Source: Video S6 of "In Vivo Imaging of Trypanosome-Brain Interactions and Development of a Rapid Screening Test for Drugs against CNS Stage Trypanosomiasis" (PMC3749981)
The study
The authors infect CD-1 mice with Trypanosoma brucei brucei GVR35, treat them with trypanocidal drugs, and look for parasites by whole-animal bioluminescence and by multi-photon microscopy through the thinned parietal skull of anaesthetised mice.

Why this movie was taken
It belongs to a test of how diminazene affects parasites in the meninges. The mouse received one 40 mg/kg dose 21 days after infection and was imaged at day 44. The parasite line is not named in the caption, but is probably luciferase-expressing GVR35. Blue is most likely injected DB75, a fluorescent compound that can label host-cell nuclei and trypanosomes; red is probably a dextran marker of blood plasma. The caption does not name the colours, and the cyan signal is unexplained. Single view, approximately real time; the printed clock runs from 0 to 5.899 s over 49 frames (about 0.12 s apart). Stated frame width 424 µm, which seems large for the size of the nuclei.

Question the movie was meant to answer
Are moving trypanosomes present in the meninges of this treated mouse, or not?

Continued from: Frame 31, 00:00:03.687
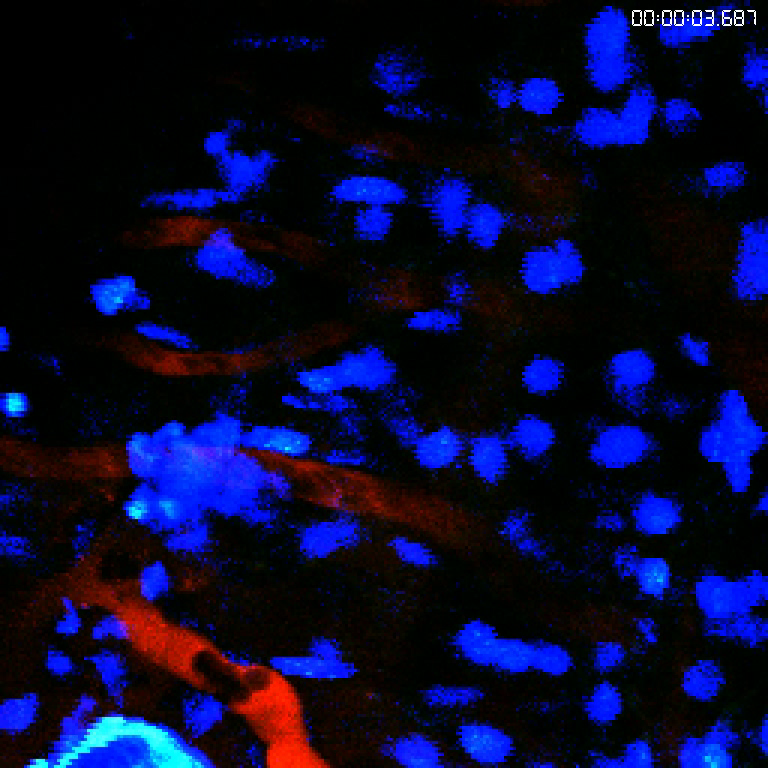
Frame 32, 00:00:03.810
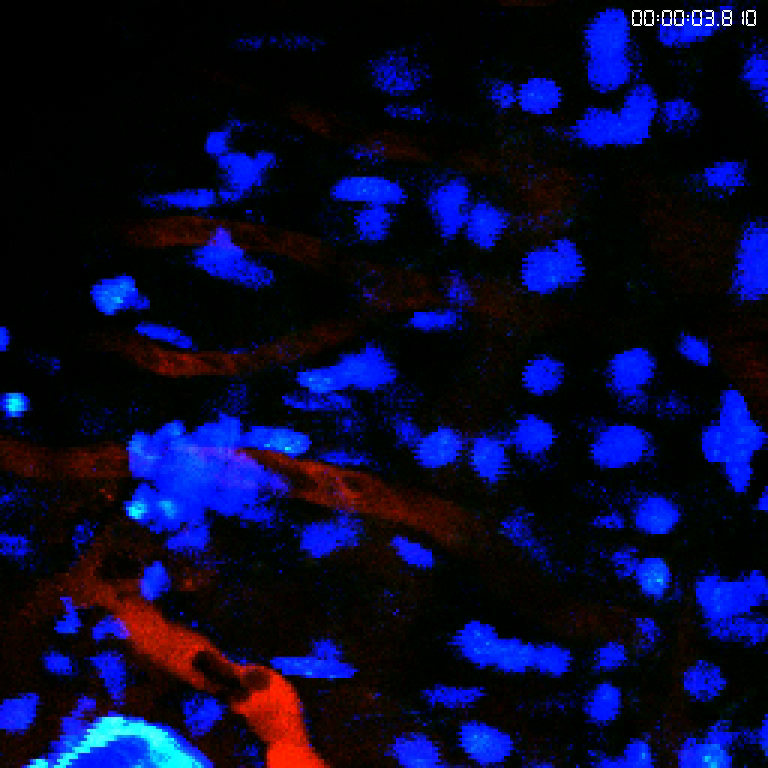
Red cells keep passing through the small meningeal vessels. The lengthwise dark streak in the upper loop has given way to dimmer, more even plasma, and faint plasma again fills much of the stretch where the two loops seem to converge, which supports the shared vessel I proposed. Beside the nuclear cluster, the gaps regroup into a dark streak near the cluster and an oval gap just past the weak DB75 patch, edged by an oblique line of plasma.

The patch is slightly fainter, a few speckles near that line. Nothing compact or bright appears in it, so a nucleus on or beside the wall still accounts for it better than an anchored parasite.

Where the loops converge, faint DB75 speckles seem to ring a dark centre. They are no stronger than the grain around other weak nuclei, so I cannot read a cell shape from them; a weakly labelled nucleus slightly out of focus could give scattered signal there.

The brightest vessel's gaps and the well-labelled nuclei stay fixed, and no swimming parasite is identifiable.

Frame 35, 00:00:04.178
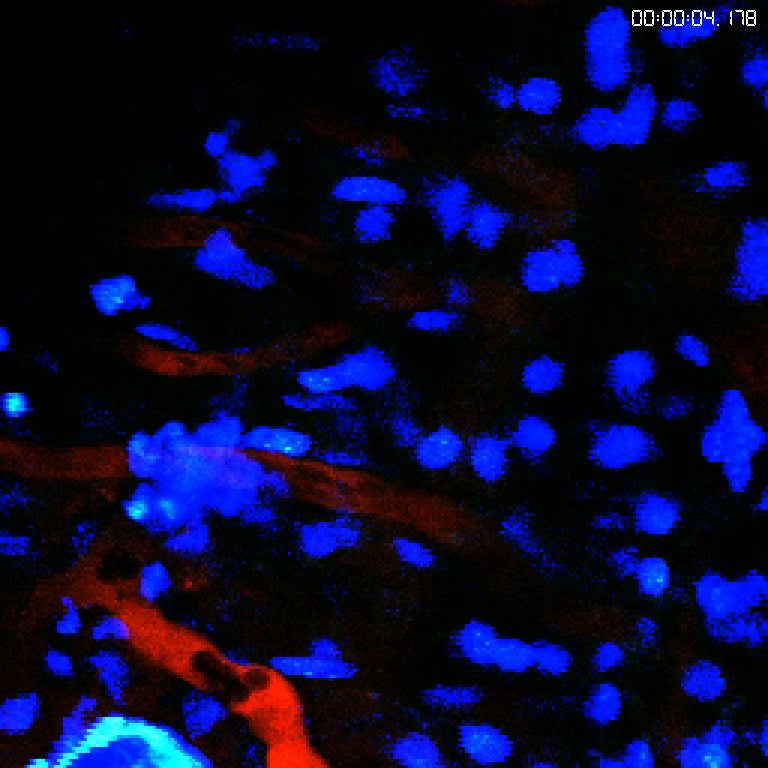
Red cells keep streaming through the small vessels, and the upper loop shows how they may be arranged: from 3.933 s its far stretch appears as thin plasma lines flanking a dark core. In other microvessels, red cells travel centrally with a plasma-rich layer along the wall, so this is probably a file of cells blurred by the scan. By 4.178 s the loop is dim.

Where the loops converge, plasma about doubles at 3.933 s and the DB75 speckles strengthen with it, then both fall back, while the upper loop's far stretch is weak. A shallow part fading as a deeper part and its nucleus brighten again points to brief focus movement, and to a host nucleus there rather than a curled trypanosome.

Beside the nuclear cluster, the oval gap has passed by 3.933 s, several small gaps appear at 4.056 s, and they blur into dimmer plasma at 4.178 s. The weak DB75 patch hardly changes through this, as expected of a fixed nucleus on or beside the wall.

The brightest vessel's gaps and well-labelled nuclei stay fixed, and no swimming parasite is identifiable.

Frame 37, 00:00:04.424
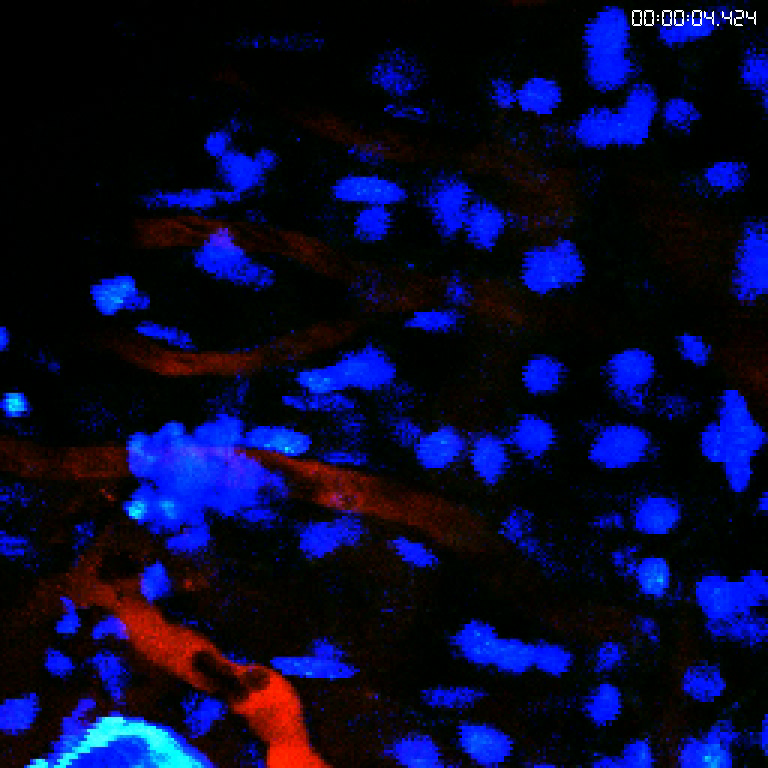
The upper loop comes up clearly here: its far stretch reaches its brightest yet at 4.424 s, while plasma at the proposed convergence is at its faintest so far. More plasma in the loop could brighten it, but the opposite change farther along also fits tissue moving so that the shallower part comes into focus. The lower loop's gaps give way to smoother signal by 4.424 s without brightening, as expected if red cells moved on.

Beside the nuclear cluster, dark cores rimmed by plasma at 4.301 s, probably grouped red cells, are replaced by brighter, more even plasma. The weak DB75 patch looks like a small mixed mark because the plasma over it nearly doubles; its DB75 signal hardly changes. The nucleus against the upper loop likewise gains overlapping plasma while its DB75 outline stays. That comparison supports a host nucleus on or beside the wall.

The brightest vessel's gaps and well-labelled nuclei stay fixed, and no swimming parasite is identifiable.

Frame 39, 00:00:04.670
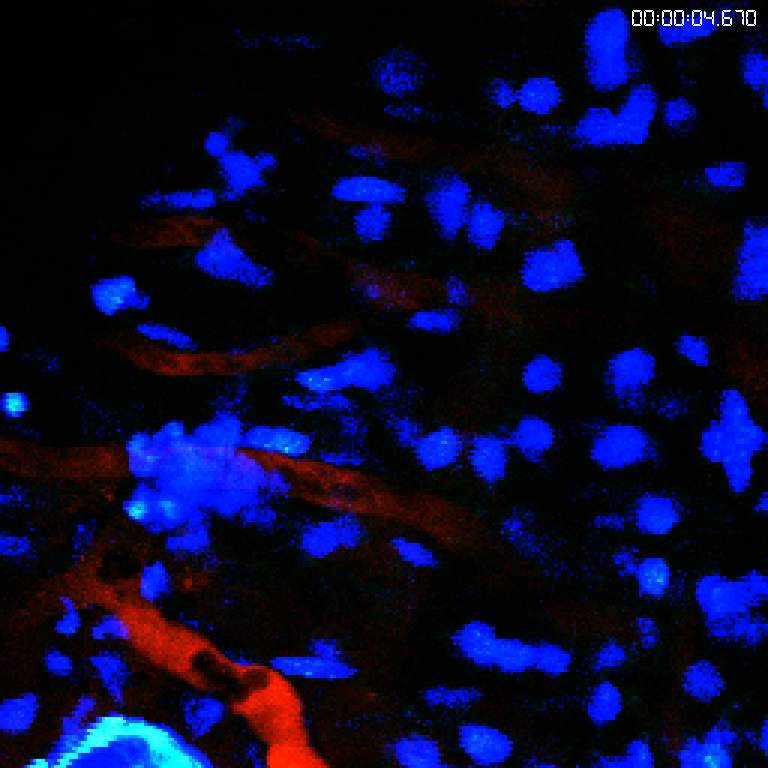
Focus and blood both shift here. The upper loop's far stretch fades over both steps to nearly its weakest yet, while the proposed convergence brightens to more than twice its plasma level at 4.424 s. At 4.670 s the DB75 speckles there also strengthen, to their highest so far. Plasma-rich blood moving along the vessel would not brighten a nucleus, so a brief focus movement onto the deeper part fits better, though red cells re-entering the loop may contribute.

The DB75 speckles at the convergence therefore probably belong to a weakly labelled nucleus lying slightly below focus. They gather into a small patch at their usual site and do not travel.

Beside the nuclear cluster, a dark gap appears at 4.547 s and gives way to elongated gaps and dimmer plasma, probably from several red cells. The weak DB75 patch stays at its site with little change. The nucleus against the upper loop loses its overlapping plasma signal yet keeps its outline.

The brightest vessel's gaps hold still, and no swimming parasite is identifiable.

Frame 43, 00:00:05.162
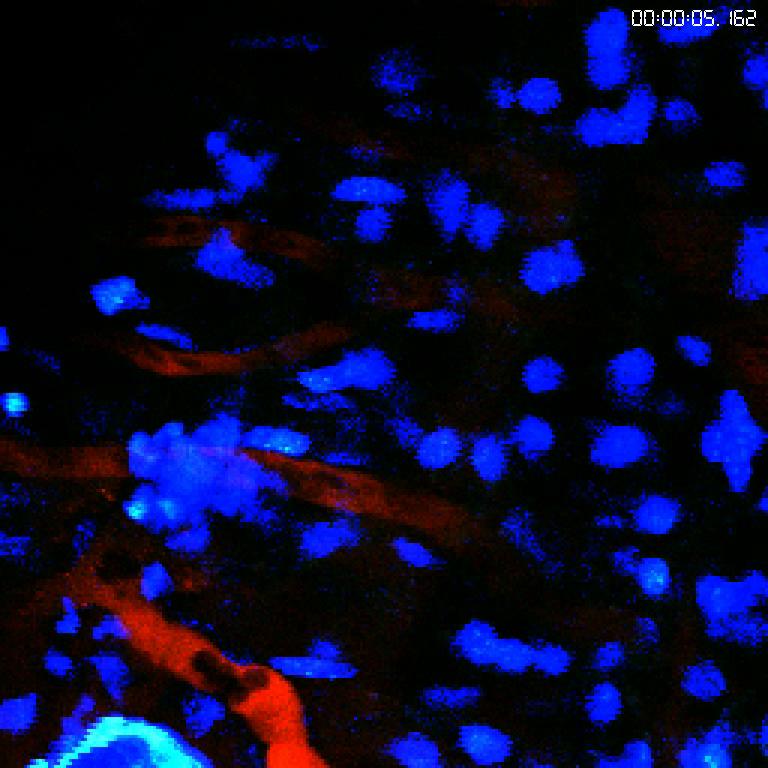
Red cells keep crossing the small vessels in irregular groups. Beside the nuclear cluster, an elongated gap at 4.793 s gives way to smoother plasma at 4.916 s. New gaps edged by a bright plasma line follow at 5.039 s, then mostly even plasma with a darker pocket nearer the cluster. In the lower loop, smooth bright plasma at the bend at 4.916 s is broken by a small gap at 5.162 s, and similar gaps enter the upper loop.

Weakly labelled nuclei across the whole field are at their dimmest at 4.793 s, and largely recover by 5.039 s without moving sideways. That probably reflects a slow, shared focus drift rather than any cell response. At the proposed convergence, plasma and DB75 drop from their peak at 4.670 s and then stay low.

The weak DB75 patch beside the cluster is faintest at 4.916 s, when the plasma over it is also low, and recovers as plasma returns. A nucleus on or beside the wall, dimmed with its surroundings, explains this.

The brightest vessel's gaps and well-labelled nuclei stay fixed, and no swimming parasite is identifiable.

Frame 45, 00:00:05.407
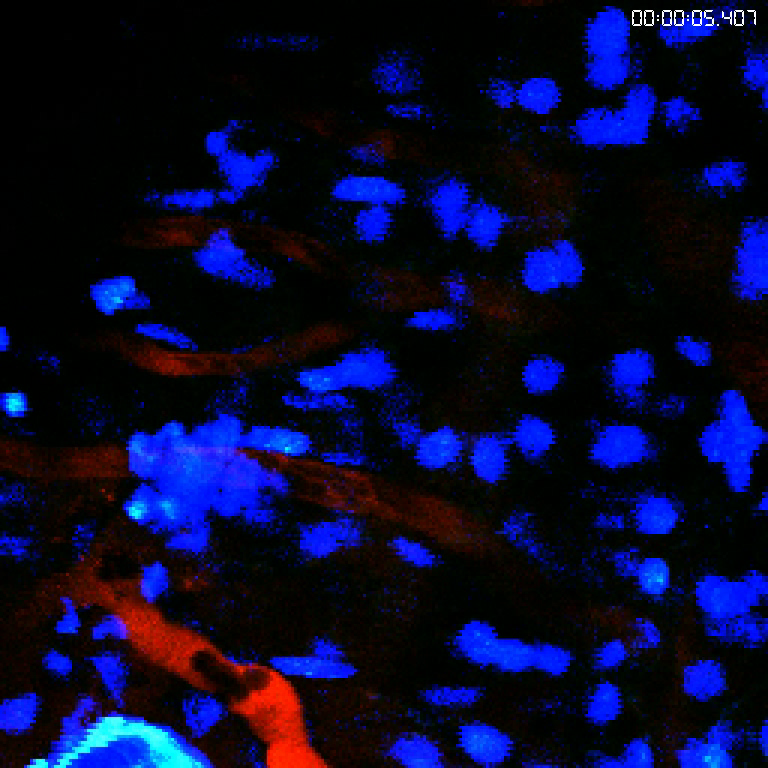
Red cells now pack the vessel beside the nuclear cluster more closely. At 5.285 s bright plasma surrounds a few gaps and shows strongly through the cluster's margin. By 5.407 s that signal is dimmer, and only thin plasma lines outline adjoining gaps, probably several red cells with little plasma between them. At the vessel's far end, the weak DB75 body fills in again at 5.407 s, as it did at 0.860 and 3.318 s, so the tissue probably dips through focus once more. Meanwhile the lower loop's gap at the bend thins to a faint streak as plasma refills it.

The upper loop's plasma runs almost unbroken into the convergence at 5.285 s, then breaks up again. DB75 speckles there strengthen and fade with it. Where plasma signal has flickered over the frames so far, it traces both loops into one trunk, which supports the shared vessel, although no single frame shows the lower loop fully connected.

The weak DB75 patch beside the cluster is only scattered speckles, with no compact dots. The brightest vessel's gaps and well-labelled nuclei hold still, and no swimming trypanosome is identifiable.

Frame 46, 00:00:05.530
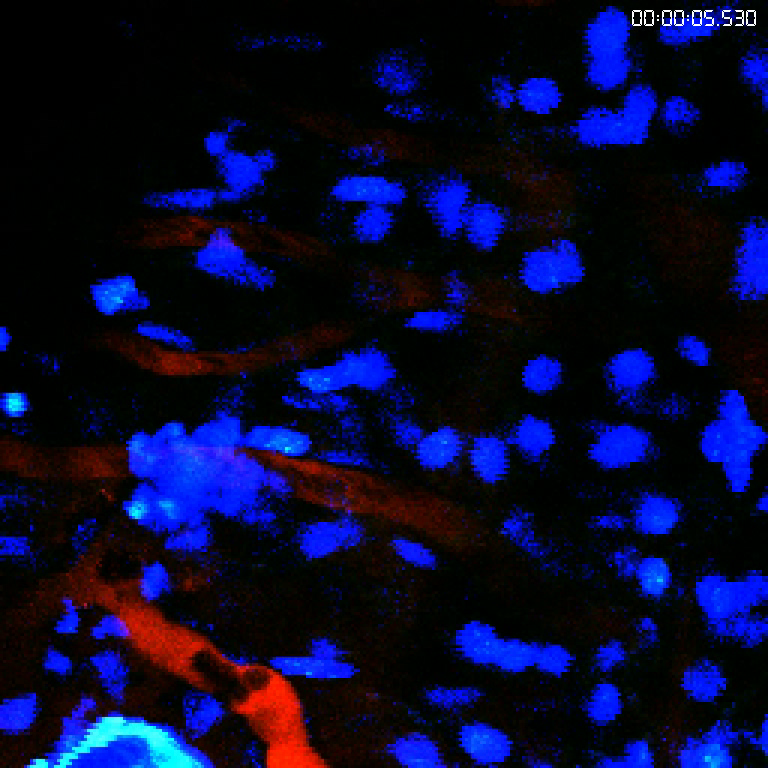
Blood keeps moving through the vessel beside the nuclear cluster: the adjoining gaps of 5.407 s have given way to more even plasma with one darker pocket, as expected if that group of red cells moved on. Small dark gaps now break up the plasma in the upper loop.

Deeper among the tissue nuclei, the weak DB75 body at the far end of this vessel thins and dims in place, and the faint plasma signal beside it fades too. This reverses the filling-in of 5.407 s, so the body is probably a host nucleus slipping back out of focus. Its curved look could suggest a parasite, but it has faded and returned at one site without travelling.

The weak patch beside the cluster strengthens a little at its usual site, still diffuse and without compact dots. The brightest vessel's gaps and well-labelled nuclei stay fixed, and no swimming trypanosome is identifiable.

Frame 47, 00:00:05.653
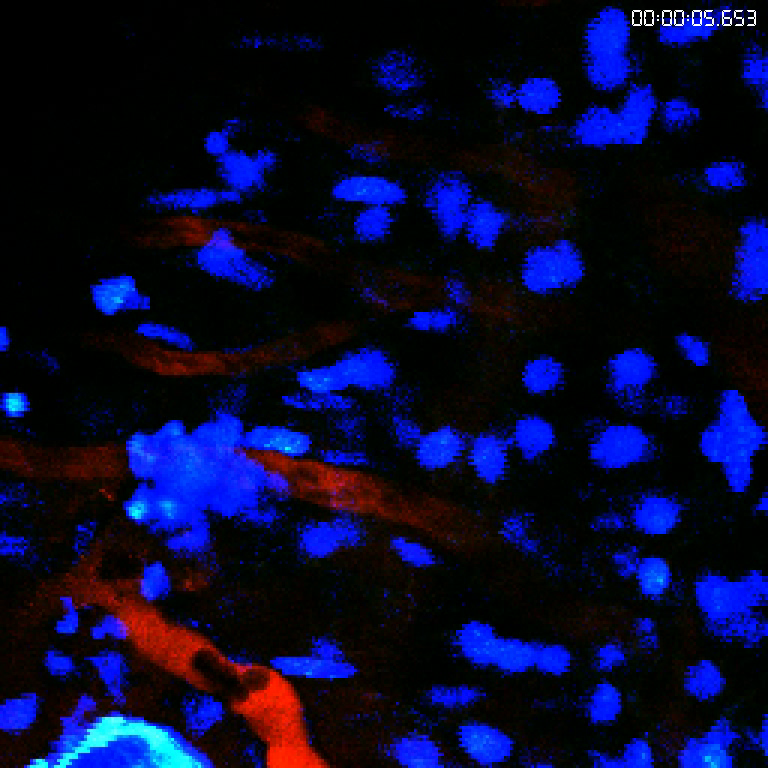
Plasma-rich blood has moved into the vessel beside the nuclear cluster: the marker about doubles around the weak DB75 patch, while a small dark gap, probably a red cell or two, lies nearer the cluster. The patch's DB75 signal stays level in this brighter plasma and gains neither an outline nor compact dots. Label that holds steady while blood changes over it fits a nucleus on or beside the wall; an anchored parasite is possible but has nothing specific in its favour.

At the convergence of the loops, plasma dims slightly and the loose DB75 speckles seem to line up as a short oblique streak. Their total signal does not rise, and the streak is no stronger than the grain of other weak nuclei. It probably is a chance arrangement at the site of a weak, slightly out-of-focus nucleus, not a trypanosome.

The brightest vessel's gaps and well-labelled nuclei stay fixed, and no swimming trypanosome is identifiable.

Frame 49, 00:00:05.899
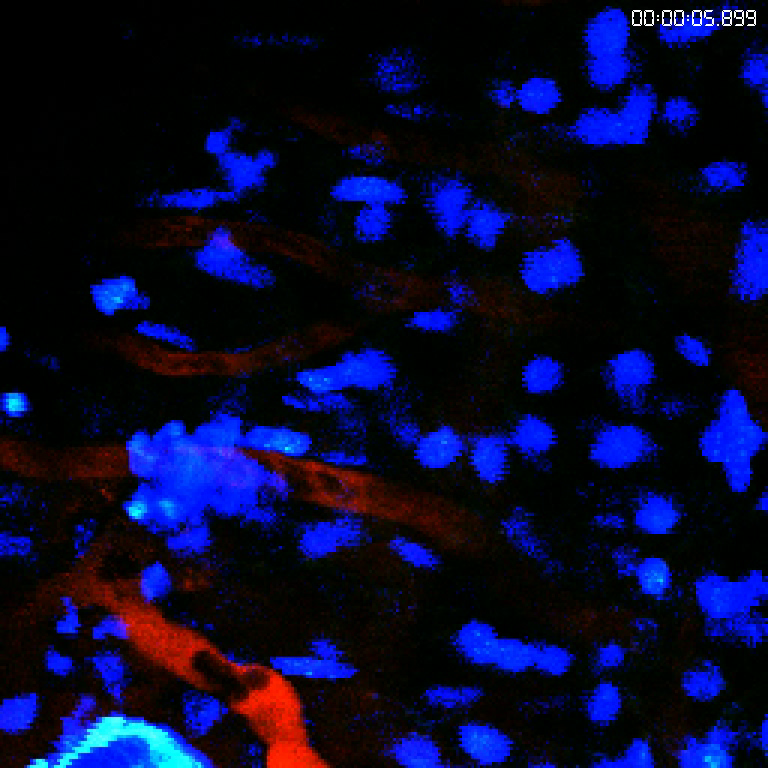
Red cells are still crossing the small vessels as the movie ends. The lower loop's small dark gap at 5.776 s is replaced by smoother, dimmer plasma at 5.899 s. Beside the nuclear cluster, fairly even plasma gives way to an oval gap with a plasma rim, probably one or several red cells, and the weak DB75 patch remains as a few speckles along its edge. At the convergence, the DB75 speckles are loose again, with plasma around them, and have not travelled.

Over 5.9 s, the brightest vessel's gaps never moved, which suggests stalled cells or a fixed structure, and the well-labelled nuclei stayed put. I identify no swimming trypanosome: the small bright dots that jump between frames in this study's 25-day infected movie never appear here. The patch beside the cluster kept to one site at the edge of a host nucleus, so a wall nucleus is the likelier reading, though a dim anchored parasite cannot be strictly excluded. Parasites outside this plane would be missed, so this does not show that treatment cleared the meninges.

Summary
The meninges, probably the dura, carry small blood vessels through tissue rich in resident cells. Over 5.9 s, blood kept flowing while the cells stayed still. In the two loops and the vessel beside the nuclear cluster, dark gaps in the plasma marker were rearranged in every frame, with no pattern surviving 0.12 s, as passing red cells would cause. One gap crossed the lower loop only at 2.212 s. Plasma-rich blood filled the cluster vessel at 2.826 and 5.653 s, and red cells crowded it at 3.318 and 5.407 s. Flow direction and speed could not be read. The flickering plasma traces both loops into one trunk.

The brightest vessel kept the same dark gaps from 0.000 to 5.899 s, so it probably holds stalled cells or a fixed structure. DB75 bodies, probably host nuclei, stayed put. At 0.860, 3.318 and 5.407 s a weak body at the far end of the cluster vessel filled in and then faded; in the first two, the deeper vessel brightened as the shallower part dimmed. Brief focus movement, perhaps from breathing, explains this.

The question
I identified no moving trypanosome in this view. The study's movie of infected meninges at 25 days, with the same frame rate and stated frame width, shows what they would look like: DB75 marks them as compact bright dots that jump between frames. The same dot count gives about 67 per frame there and about 2 here, where the few are grain around fixed nuclei. The absence of moving, well-labelled parasites in this plane is therefore reliable.

The weak DB75 patch beside the cluster is the one doubtful object. It never left the edge of a host nucleus, partly followed the plasma over it, and its changing shapes were mostly noise, so a nucleus on or beside the wall is likelier than an anchored parasite. Dim or out-of-plane parasites could be missed. One short view cannot show that diminazene cleared the meninges. Nor is a drug effect proven: in other work dural trypanosomes decline after about 30 days and none were found in two mice at 39–40 days (PMC4400075), and this mouse was imaged at day 44.

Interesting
1. The brightest vessel's gaps stay fixed beside flowing vessels. This could mean blood cells stuck in the lumen, from infection or from skull thinning. I am sure the gaps are static, but not of the cause, nor whether plasma still flows past them: red-cell shadows are also weak in the large vessels of the 25-day movie. Longer imaging with labelled red cells, platelets and leukocytes, in uninfected controls too, would test this.

2. A dense nuclear cluster lies over a vessel that still carries blood. It could be perivascular inflammation: in other work T cells accumulate in the infected dura (PMC4400075), and late diminazene provokes neuroinflammation (PMC4624684). The cluster is clear; its identity and its position outside the vessel are guesses. A z-stack with CD45, T-cell and macrophage markers, plus imaging before and after treatment, would help.

3. Dural vessels leak, so diminazene may reach parasites here more easily than those in the brain. If so, quiet meninges could coexist with surviving brain parasites. This is a guess that the movie cannot test; imaging the meninges and assaying the brain of the same mice, with untreated mice at the same day, would.

